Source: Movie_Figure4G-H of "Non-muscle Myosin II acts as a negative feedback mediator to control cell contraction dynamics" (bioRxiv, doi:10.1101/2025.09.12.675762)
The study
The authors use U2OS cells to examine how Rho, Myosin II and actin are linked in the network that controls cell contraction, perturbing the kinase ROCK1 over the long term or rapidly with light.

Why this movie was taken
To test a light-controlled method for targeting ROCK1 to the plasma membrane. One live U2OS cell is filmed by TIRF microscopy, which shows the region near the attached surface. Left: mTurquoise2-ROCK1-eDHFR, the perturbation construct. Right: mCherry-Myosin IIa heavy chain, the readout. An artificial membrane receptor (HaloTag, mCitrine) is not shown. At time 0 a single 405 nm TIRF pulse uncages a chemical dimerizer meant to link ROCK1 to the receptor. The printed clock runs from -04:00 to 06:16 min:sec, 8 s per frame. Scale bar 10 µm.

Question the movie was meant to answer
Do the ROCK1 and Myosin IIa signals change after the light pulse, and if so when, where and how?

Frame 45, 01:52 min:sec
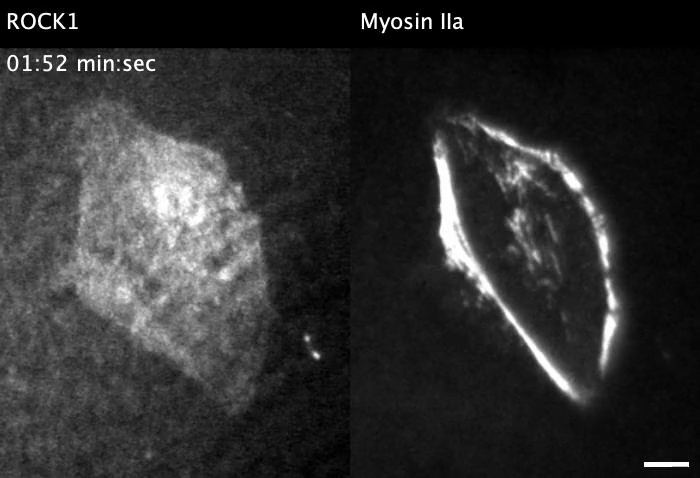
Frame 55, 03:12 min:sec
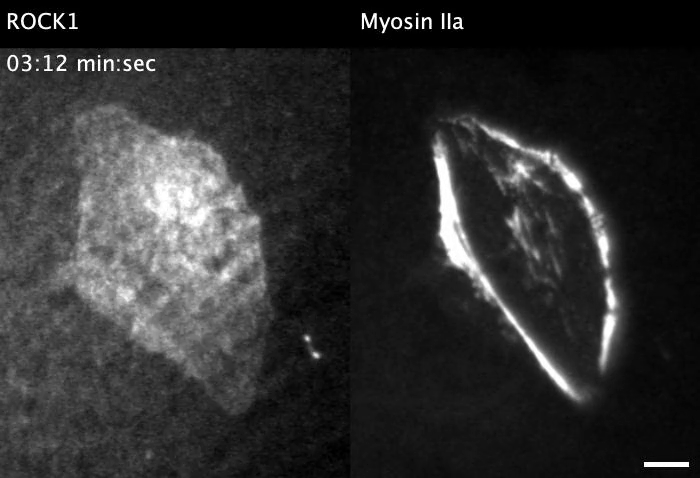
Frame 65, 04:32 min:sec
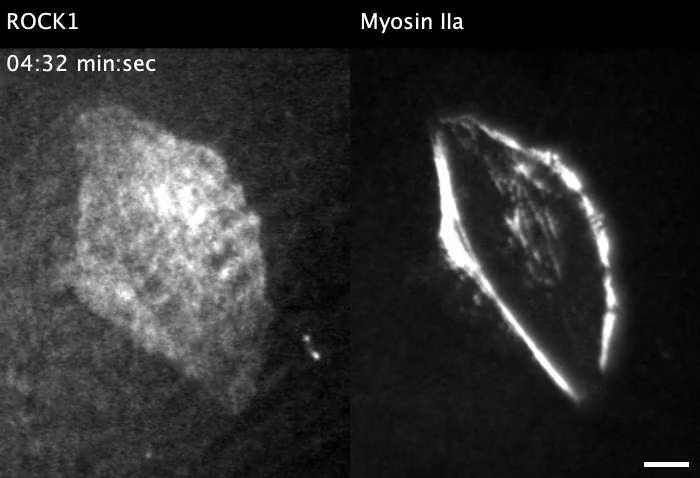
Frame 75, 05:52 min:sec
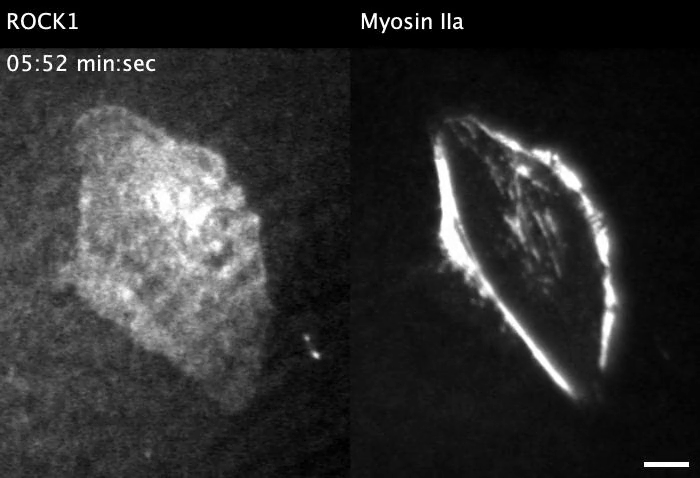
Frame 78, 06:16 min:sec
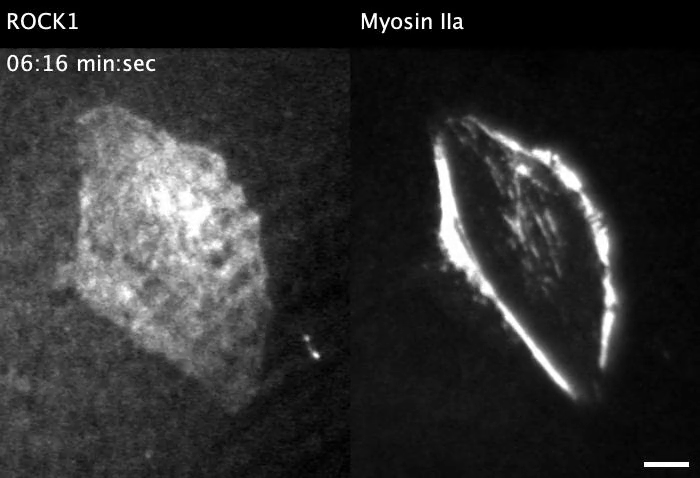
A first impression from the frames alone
Myosin in one cluster overshoots and fades while ROCK1 stays high. Seen: the upper cluster peaks near 02:24 and then fades, while ROCK1 at the surface does not fall and the streaks below persist and align. Inference: a constant kinase input with a peaked myosin output resembles local adaptation, through phosphatase, depletion of actin, delayed negative feedback on Rho, or transport of filaments into neighbouring streaks. From established work, the Rho-myosin network has delayed negative feedback that can produce pulses. The fact that only the cluster overshoots, not the streaks, suggests that actin organisation decides whether the response is transient or sustained. A spontaneous pulse riding on the response is the main alternative.

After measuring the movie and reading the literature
A myosin patch dips beside the light spot
In one cell, after light pulled the kinase ROCK1 to a spot on the cell's underside, one nearby patch of the motor protein myosin brightened, dimmed by about a third and partly recovered while ROCK1 stayed high; the cause is untested, and ordinary pulsing or local rearrangement is likelier than a new form of adaptation.

What is missing comes first: there is one local-uncaging movie, one cell and one such cluster, with no actin, active Rho or phospho-myosin channel. The dip can be measured; its cause cannot be tested.

The dip is real. In a tight box on the cluster, myosin rises sixfold to a peak at 2:24, falls 36% by 4:56 and partly recovers by 6:16. ROCK1 in the same box changes by only 3-4%. The change is far above frame noise, drift and focus are stable, and it survives removing clipped pixels.

Three details change its meaning. First, the cluster does not simply fade: its core recovers, and only its left arm stays low. Second, it is not cluster versus streaks: one streak segment falls 30%, another 18%, and even an arc outside the ROCK1 zone dips 15%. The streaks as a group fall briefly with the cluster before gaining and become somewhat better aligned. Third, the input is not uniform. Figure 4B-C identifies this cell as the local-spot experiment, and ROCK1 first rises most about 8 um from the cluster. At that maximum myosin rises, pauses for about 1.5 min, then reaches +220% without a fall, while ROCK1 levels near +103%.

This speaks against adaptation to constant ROCK1 as the general response. The paper's means agree: 20 locally uncaged cells to 4.5 min and 24 whole-area cells to 10 min, though means can hide unsynchronised dips. In the whole-area movie 2 of 17 boxes dip by more than a fifth of their gain.

Two ordinary readings are about equally likely. A network pulse may ride on the response: the cells are in a stimulated state, unlit movies show falls this large, though by a loose benchmark, and cluster and streaks dip together. Against it, ROCK1 recruitment reduces Rho pulses. Or myosin is redistributed: from frame 50 to 68 the cluster loses about 35 units and the streaks gain 37, but central myosin falls 7% in between, and flow after the peak is weak and inward, the opposite of export. Lifting out of the TIRF layer is not excluded.

The nearest paper opened, from the same group and assay, already reports contractile myosin flows and delayed negative regulation of ROCK1-driven myosin. What is left as new is a dip in one cluster. That actin organisation decides the response is untested and unsupported.

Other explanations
1. True local adaptation (delayed feedback on Rho, phosphatase, or ROCK1's PHC1 domain), 15%. For: a sister paper infers delayed negative regulation of ROCK1-driven myosin in this same assay; myosin at the ROCK1 maximum pauses for 1.5 min. Against: no fall at the ROCK1 maximum; no overshoot in the 20-cell mean to 4.5 min or the 24-cell mean to 10 min, though means could hide unsynchronised dips; cluster partly recovers.
2. Cluster lifts out of the TIRF layer, 10%. Against: ROCK1 at the same membrane falls only 3-4%. Not excluded, since cortex can lift without membrane.
3. Bleaching, focus, drift or clipping, 5%. Bleaching cannot give recovery or neighbouring gains; focus and drift stable; dip survives excluding clipped pixels.
Separate claim, that actin organisation decides transient versus sustained: no actin channel, and streak segments dip as well. Untested and not supported.

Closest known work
Nearest: PMC13646499 (Life Sci Alliance 2026, opened). Same local ROCK1 uncaging and myosin IIa readout; reports recruitment, strong contractile flows, and PHC1-linked delayed negative regulation, inferred from a stronger late response in a mutant. It does not, in the passages read, describe one cluster dipping; its figures were not viewed.
PMC7710677 (Kamps 2020, passages): local GEF recruitment gives a Rho response that peaks then decays; readout is Rho and the input lies upstream.
PMC5477492 (Oakes 2017, passages): local RhoA activation raises myosin towards a plateau over 15 min with flow along stress fibres towards the spot; no overshoot described.
PMC5865161 (Qin 2018, passages): myosin oscillation through ROCK and phosphatase in fly epithelium.
PMC5716289 (Graessl 2017) and PMC13525609 (published version of the source) are not in the open collection.
Left as new: only a dip in one cluster of one cell.

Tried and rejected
Wide box on the cluster included the advancing arc and made recovery look complete; replaced by a tight box. Whole-image focus loss, drift and clipping rejected. Outward transport: optical flow found convergence, not export, after the peak. The dip scan includes noise, bleaching and edge motion; in the main movie the median relative dip was 24% before and 20% after the pulse, so relative dips did not become commoner. CA-ROCK1 and Rho-sensor movies not opened. No averaging over cells is possible.

